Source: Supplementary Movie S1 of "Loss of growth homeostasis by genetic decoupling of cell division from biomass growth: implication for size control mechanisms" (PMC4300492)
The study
The authors film budding yeast colonies in a microfluidic device under constant medium and ask how glucose outside the cell and glucose entering the cell each relate to cell size and division rate. They use strains lacking all native glucose transporters, some with one transporter put back under a doxycycline-inducible promoter.

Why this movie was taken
It compares one strain at two external glucose concentrations. The cells lack all other glucose transporters, express only HXT4 (intermediate affinity) from the TET promoter with 2.5 µg/ml doxycycline, and keep the glucose sensors Snf3 and Rgt2. They were grown to log phase in maltose with doxycycline, then moved to the device in synthetic complete (SC) medium with glucose. Left panel: 0.1% glucose; right panel: 2% glucose. Greyscale images, 60× air objective, 30°C; no fluorescent marker is shown. One image every 10 min; the printed clock runs from 0:00 h to 24:50 h. No scale bar.

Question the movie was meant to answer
How do cell number and cell size behave over about a day at each external glucose level?

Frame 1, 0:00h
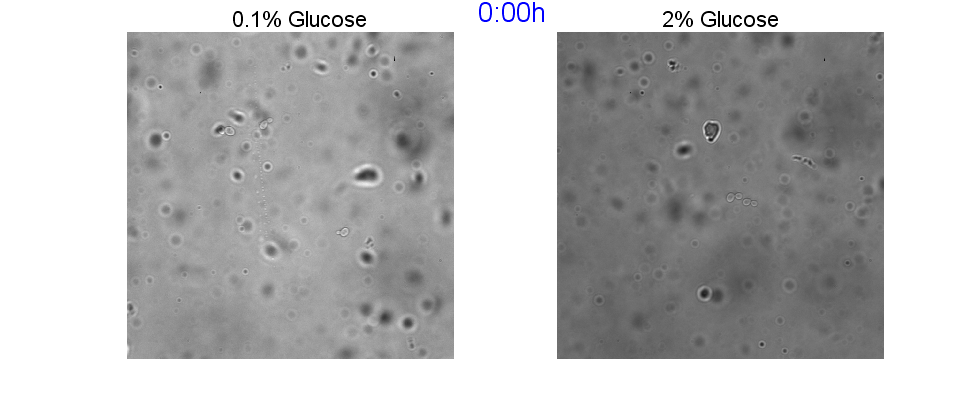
Each budding yeast cell here takes up glucose by facilitated diffusion through a single transporter, Hxt4, so uptake depends on both transporter amount and the external sugar. Wild-type cells adjust this: the membrane sensors Snf3 and Rgt2 detect outside glucose and relieve Rgt1 repression of HXT genes. Here doxycycline sets HXT4 transcription, while the sensors remain able to signal. From Hxt4's published Km of about 6–9 mM (PMC9071158), uptake should be below half-maximal at 0.1% (about 5.6 mM) and near saturation at 2% (about 111 mM), if Hxt4 abundance in the membrane is similar. The authors' movie legend, however, treats influx as constant between the panels, which would leave the sensors as the main thing that differs. Glucose also feeds PKA and TORC1 signalling, which supports growth and, in other work, raises the size at which cells pass Start (PMC3247754). The movie therefore tests how fast founders divide and how large their descendants become.

The populations are still a few founders. At 0.1%, sharp outlines show an oval cell and two mothers carrying small buds; at 2%, a short chain of about four small cells is probably two mother–bud pairs. The buds show that these cells had already passed Start, probably during growth on maltose, so they say little yet about glucose. The blurred dark bodies lie out of focus and cannot be counted as founders.

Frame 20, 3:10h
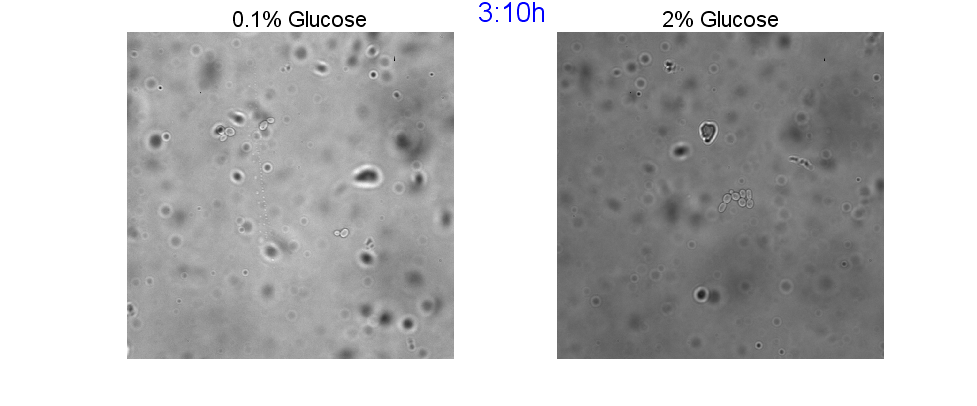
The 2% founders have finished their first buds and begun a new round of division, while the 0.1% founders grow slowly within their first cycle. At 2%, no new body appears for about an hour and a half, but the two smaller cells of the chain fill out to near mother size, so growth has not stopped. Buds then emerge from about 1:40h, and by 3:10h there are roughly eight or nine bodies, counting buds, so that lineage has about doubled, mostly in the second half. At 0.1%, the two budded mothers still carry their original buds and have made no new ones. The bud on the isolated mother roughly doubles its outline area, mostly after 2h, while the other mother's bud enlarges less. One new bud appears beside the oval cell after about 2h and keeps growing.

The pause at 2% probably reflects the switch from maltose: in other work, glucose shuts down maltose permease, and cAMP delays Start by repressing CLN1 and CLN2 (PMC3247754). Buds that enlarge slowly after Start suggest that at 0.1% glucose entry limits biosynthesis itself at first, not just commitment to division. With so few founders, chance differences in cell-cycle stage remain possible, and size cannot yet be compared.

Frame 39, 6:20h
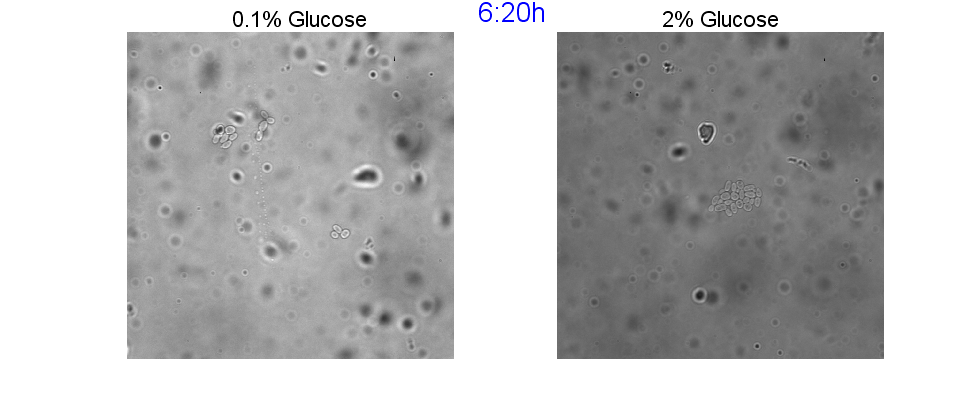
The 0.1% cells complete a slow first cycle and then speed up, while the 2% lineage keeps dividing without a visible pause. At 0.1%, the oval cell's bud grows to near mother size by about 4:10h and the isolated mother's first bud goes on enlarging slowly; only the third family looks almost static. New buds then appear in all three families between about 4:10 and 5:20h, and several reach near full size in roughly an hour and a half, so about six bodies become 13 or so. At 2%, about nine bodies become roughly 28, a doubling time near 2h.

The change of pace at 0.1% is the main event. A bud that needed more than four hours to grow is followed by buds that need about a third of that, in the same constant medium. The cells have therefore probably changed, by finishing the shift from maltose to glucose metabolism or by accumulating enough Hxt4 at the membrane; neither is visible. Low flux through Hxt4 may have prolonged that adjustment, and a shared adjustment would explain the loosely synchronous budding. Once cycling, the 0.1% cells may divide almost as fast as those at 2%, but one round cannot establish a rate. Neither condition yet shows a clear size difference.

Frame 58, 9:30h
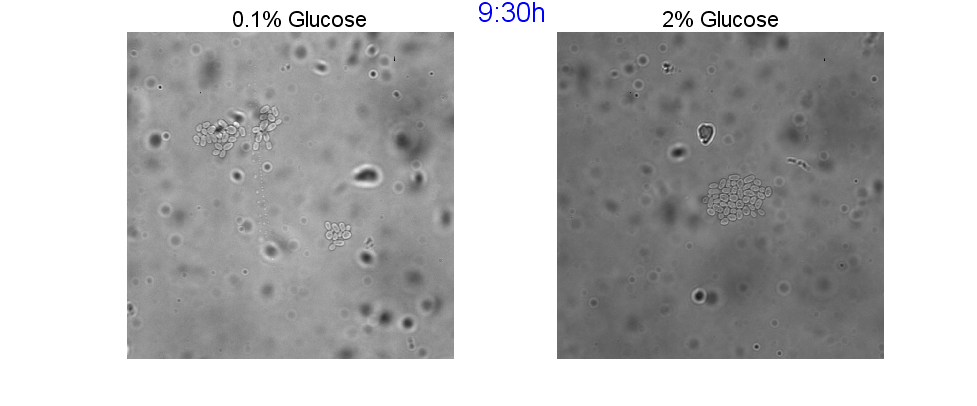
The 0.1% lineages now proliferate steadily, and over this interval they outpace the 2% colony. All three families grow: the isolated trio buds from about 6:50h and reaches ten or eleven bodies including buds, while the total rises from about 13 to about 45, a doubling time near 2h. The 2% colony goes from roughly 28 to about 50, and its area doubles in about 3.2h, so my earlier 2h figure no longer describes it. Packed cells make these counts approximate.

This supports a slow first cycle, rather than lasting slow growth, as the main early handicap at 0.1%. Once adapted, Hxt4 at about 5.6 mM evidently imports enough glucose for repeated divisions. Why 20-fold more sugar gives no faster division is open: the 2% cells may be limited by something other than import, may keep less Hxt4 at the membrane, or may be held back by signals from Snf3 and Rgt2, which see far more glucose here. Buds of mixed sizes at 0.1% suggest the near-synchrony is fading. Mature cells still look similar in size.

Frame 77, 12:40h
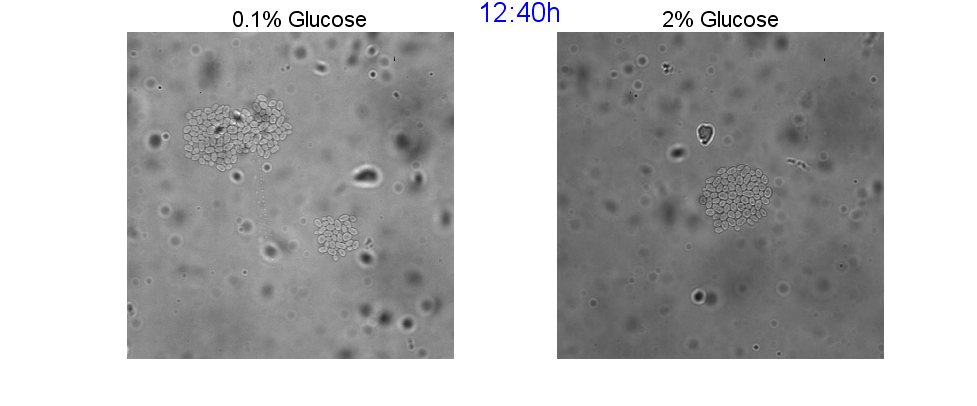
The cells at 0.1% keep dividing fast while the 2% colony slows markedly, so the populations have changed places. At 0.1%, the isolated family goes from about 10 or 11 bodies to just over 30, buds included. The other two families press together from about 10:30–11:00h into one sheet of roughly 100, which implies a doubling time near 2h. The 2% colony rounds out from about 50 bodies to 70–80 as its area rises about 1.5-fold, a doubling time of roughly 5h.

Crowding or local sugar depletion explains this poorly, because the merged 0.1% sheet is larger and just as packed, in poorer medium; in other yeast monolayers, 2% glucose supports growth hundreds of micrometres deep (PMC6624017). The slowing at 2% is therefore probably a response within the cells. The authors' companion movie shows this same colony beside one with the same HXT4 construct but no Snf3 or Rgt2, which at 2% still doubles about every 2h over these hours. The slowing thus appears to need the sensors, although whether they restrain growth directly or lower Hxt4 at the membrane is not visible. High glucose does cause endocytosis of the high-affinity Hxt2, Hxt6 and Hxt7 (PMC5575463). Mature cells still show no clear size difference.

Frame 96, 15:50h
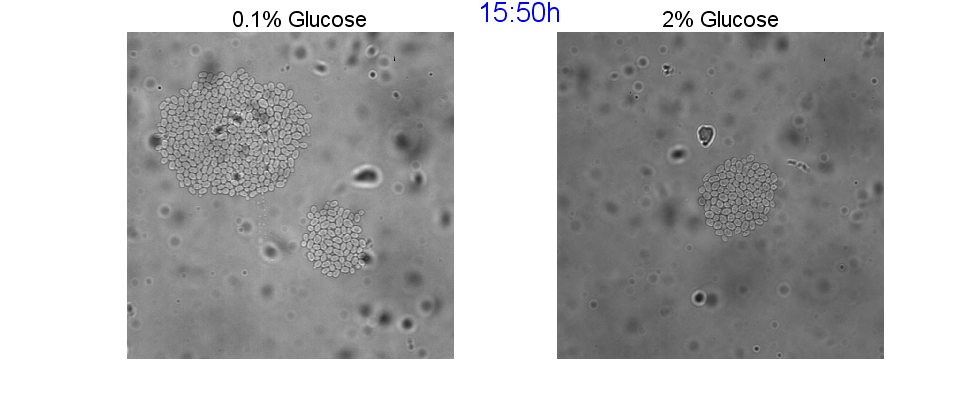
The cells at 0.1% remain in rapid exponential growth, while the 2% colony stays slow without stopping. The merged 0.1% sheet covers nearly three times its earlier area and now holds about 300 bodies, and the isolated family goes from just over 30 to about 80: doubling times of roughly 2–2.5h. The 2% colony goes from 70–80 to about 100, now doubling in about 7h.

Neighbouring cells in the large 0.1% sheet move apart about as fast near its middle as near its edge, so growth is not confined to the rim, which further weakens crowding as an explanation for the far smaller 2% colony. That colony's area rises only about 1.4-fold, in step with its count. A division block alone should leave cells swelling, so biosynthesis and division have probably slowed together. That fits sensor signalling that restrains growth, and sensor-dependent loss of surface Hxt4 would look the same. Size begins to differ slightly: the 2% cells are rounder, with outlines perhaps 10–15% larger than those of 0.1% cells near the rim, too small a gap to be sure of in one colony.

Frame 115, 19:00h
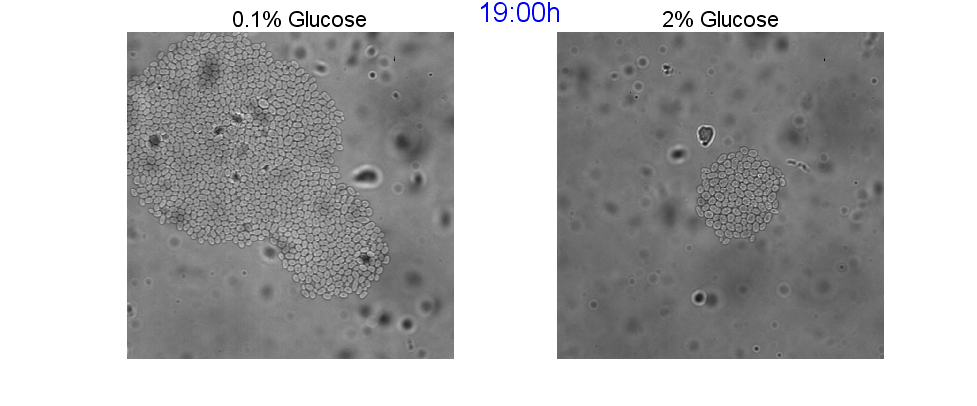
The 2% colony is slowing further but has not arrested, while nearly all new cells come from the 0.1% lineages. At 2%, colony area rises only about 1.25-fold, to roughly 130 bodies, so the doubling time has stretched from about 7h to about 9h. The growth that remains is spread evenly through this colony, so its inner cells are not selectively starved. One small 2% cell turns highly refractile at about 17:10h and then shrinks, probably because it died; its neighbours look unaffected, so death does not explain the slowing. At 0.1%, the smaller family more than doubles its area and meets the larger sheet at about 18:00h. Their combined area rises 2.4-fold despite cells leaving the field, an average doubling time near 2.5h.

That average hides a change at 0.1%: by the end of the interval, cells deep in the sheet move apart at half the rate of cells near its edge or less. Glucose is probably starting to run short in the middle of the sheet, where 0.1% medium must pass many consuming cells. The 2% cells are now visibly rounder, and the larger ones have outlines about a quarter bigger than the larger 0.1% rim cells, so size has begun to separate along with division rate.

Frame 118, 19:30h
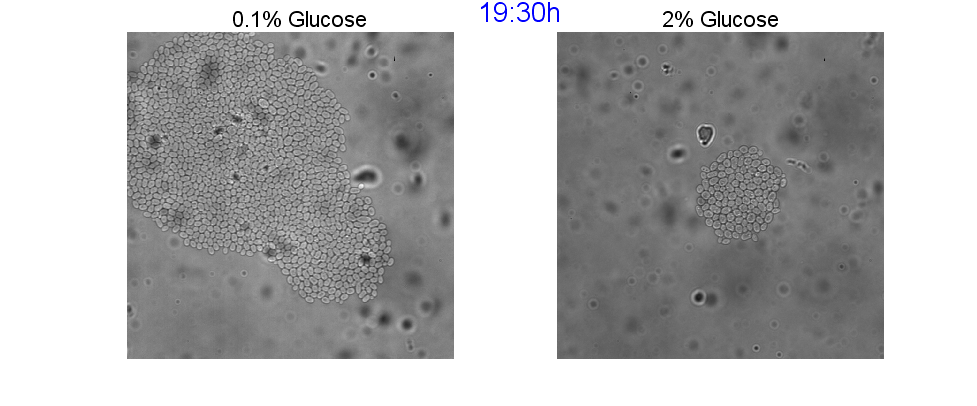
The cells at 0.1% glucose keep enlarging their sheet, but its outer rows now do more of the work, while the 2% colony shows no change that can be resolved in half an hour. The lower edge of the 0.1% sheet advances by up to about one cell length, the other free edges by roughly half that or less, and cells fill in the notch where the two families joined. The visible area grows by about 10%, which corresponds to a doubling time near 3.5h, slower than the earlier 2–2.5h, partly because cells leave the field. A rim cell's own growth could hardly move the edge so far, so several rows behind it must be pushing outward. Those rows separate from one another at close to the rim's rate, while cells deeper in the sheet separate at half that rate or less. Glucose therefore probably still enters the outer half-dozen rows readily through Hxt4 and the innermost cells less well, although pressure in the crowded middle could also hold them back.

The 2% colony keeps nearly the same outline and arrangement. At its recent doubling time of about 9h, its radius should grow by only about 2%, so this interval cannot distinguish very slow growth from arrest. It also adds nothing about cell size or about what causes the slowing.

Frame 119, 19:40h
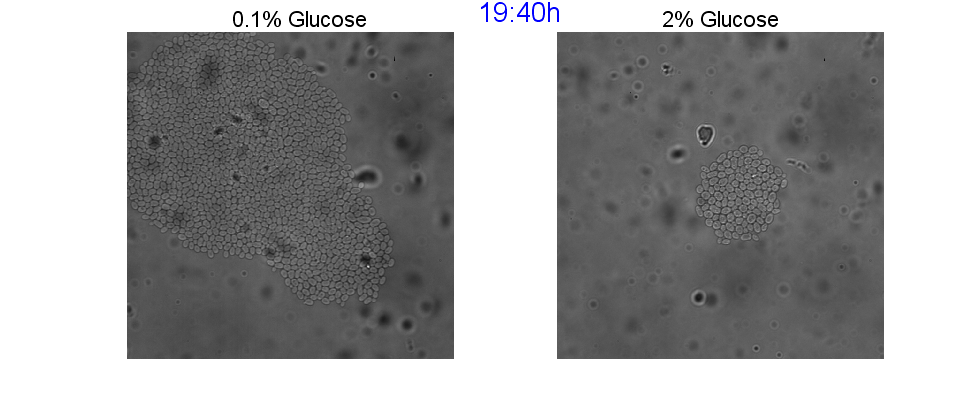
The cells at 0.1% glucose probably go on enlarging and pushing their sheet outward, but ten minutes is only about one-twentieth of the sheet's recent doubling time near 3.5h, so little can be seen. The free edges advance by at most a third to half a cell length, while cells in the upper middle of the sheet hold their positions. That doubling time predicts only about 3% more area, so the small advance gives no sign that the growth rate has changed abruptly. Movement at the border with little in the middle fits growth by the outer rows, although cells near the centre of any expanding sheet would barely shift in so short a time. The whole field darkens along with the cells at both concentrations, so their dimming reflects illumination rather than a change in their contents.

The 2% colony keeps the same outline and arrangement. At its recent doubling time of about 9h it should add only one or two bodies, so the interval reveals nothing new about arrest, cell size or glucose uptake.

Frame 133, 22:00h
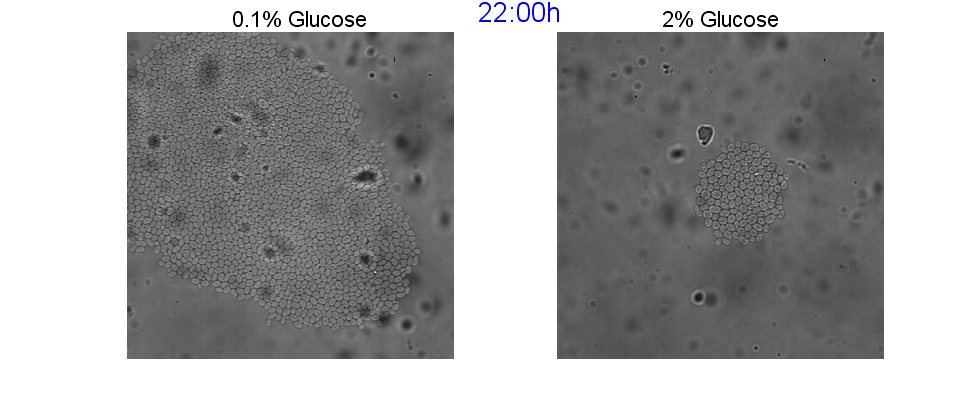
The 2% colony is growing very slowly but has not arrested. Its area rises about 1.1-fold over 2h20, in small steps spread through the colony, stretching its doubling time to perhaps 14h. Because the decline is gradual, and the one collapsed cell remains the only obvious casualty, it fits mounting restraint by sensor signalling, or steadily falling glucose entry, better than abrupt toxicity. Neither mechanism is visible.

The 0.1% cells still proliferate, but mainly in an outer zone: their lower border advances about 2.5 to 4 cell lengths and engulfs the debris beside the right margin. Visible area rises only about 1.3-fold, against 1.9-fold for a 2.5h doubling, and cells leaving the field explain only part of the gap. By 21:00–22:00h, cells in the outer three rows or so still move apart, while those more than about six rows in hardly separate and keep the same neighbours. Interior expansion within the plane has thus almost stopped. In other yeast monolayers fed 0.1% glucose, only about the first 20 µm of cells receive enough sugar to divide (PMC6624017), so local depletion is the likely reason; pressure could add to it, and ring-like outlines in the middle suggest that some cells are rising out of the focal plane. The larger 2% cells remain rounder and about a fifth bigger in outline than the larger 0.1% rim cells.

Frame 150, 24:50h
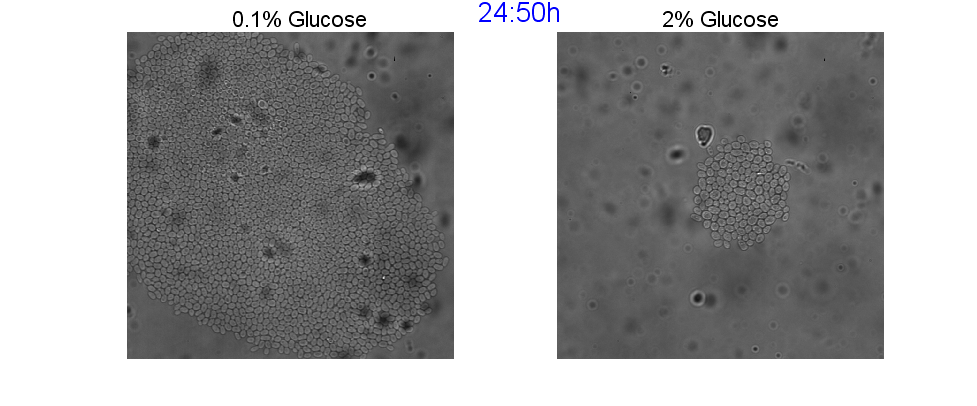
The cells at 0.1% glucose keep spreading, but only the outer zone still expands. The lower and lower-right borders advance about three to four cell lengths in 2h50, no faster than before and slowing towards the end, and visible area rises only about 1.2-fold, partly because cells leave the field. Cells in the outermost three rows or so still move apart, those in the next few rows much less, and those deeper have practically stopped, with neighbours around the large oval cell keeping the same arrangement throughout. A steady border fed by a thin growing rim fits local glucose depletion behind it, possibly with pressure. Clearly outlined interior cells are barely smaller than rim cells, so the change is mainly in growth, not size.

The 2% colony creeps outward by 1.15- to 1.2-fold, a doubling time of roughly 11–14h, so its decline may have levelled off. After a day, the 0.1% sheet covers about nine times more visible area from similarly few founders. Cells at 2% are now clearly larger and rounder: their outlines are typically about 1.3 times the area of those of 0.1% rim cells. Growth at 2% has therefore been restrained less than division. The sensorless strain in the authors' companion movie keeps proliferating at 2%, so the restraint depends on Snf3 and Rgt2; whether Hxt4 is also lost from the membrane remains open.

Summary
These yeast import glucose only through Hxt4, whose transcription is set by doxycycline, while Snf3 and Rgt2 can still sense external sugar. Growth therefore depends on glucose entry and, separately, on glucose perception. Each panel began with only a few founders moved from maltose. The 2% cells budded from about 1:40h and led early, doubling in roughly 2h by 6:20h. The 0.1% cells grew their first buds slowly, rebudded from 4:10–5:20h, then doubled every 2–2.5h.

Over 6:20–9:30h the 2% colony slowed to about 3h per doubling, then to about 5h by 12:40h, 7h by 15:50h, 9h by 19:00h and 11–14h by the end; one small cell collapsed, but there was no wider death. The 0.1% families overtook it by 12:40h and merged at about 18:00h. By 18:30–19:30h cells deep in their sheet were expanding at half the rim's rate or less, and by 21:00–22:00h only an outer zone still grew. In the authors' companion movie, this same 2% colony sits beside a sensorless one with the same HXT4 construct, which keeps dividing at 2% and fills the field. The slowing therefore depends on the sensors.

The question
The movie answers clearly for cell number, and well enough for a size difference late on. At 0.1%, roughly five bodies, buds included, became some 1,700–2,000 visible cells; at 2%, four became about 150. The 9:30h frame shows similar numbers, 15:50h shows 0.1% far ahead, and 24:50h shows about nine times more visible area. The higher sugar therefore accompanied slower division after an early lead.

For size, mature cells look alike until about 12:40h. A small difference appears by 15:50h, and by 24:50h the 2% cells are rounder, with outlines about 1.3 times the area of 0.1% rim cells. One field per condition limits generality.

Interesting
1. The 0.1% cells spent about four hours in a slow first cycle but then grew quickly. Low initial flux may delay the switch from maltose metabolism. The change of pace is clear; its cause is uncertain, and founder state could contribute. Test many founders, pregrown in maltose or low glucose.

2. The 2% colony slowed progressively over many hours, while its cells became larger and rounder. High perceived glucose without matching influx may restrain division more than growth. I am confident of the slowing and, from the companion movie, fairly confident that it needs Snf3 and Rgt2; the route from sensor to division is unknown, and sensor-dependent loss of Hxt4 is not excluded. Image functional Hxt4-GFP while measuring uptake in both strains, raise doxycycline at 2%, and return slowed colonies to 0.1% to test reversibility.

3. Growth in the late 0.1% sheet shrinks to an outer zone about three to six cells deep. Cells there probably use up the glucose, as seen in other yeast monolayers at 0.1% (PMC6624017), so constant medium need not mean a constant local environment. I am confident of the pattern, less of its cause, because pressure or growth out of the plane could contribute. Vary flow and chamber height, and use an intracellular glucose or glycolytic reporter. The same effect cannot explain the small 2% colony, which slows evenly throughout.

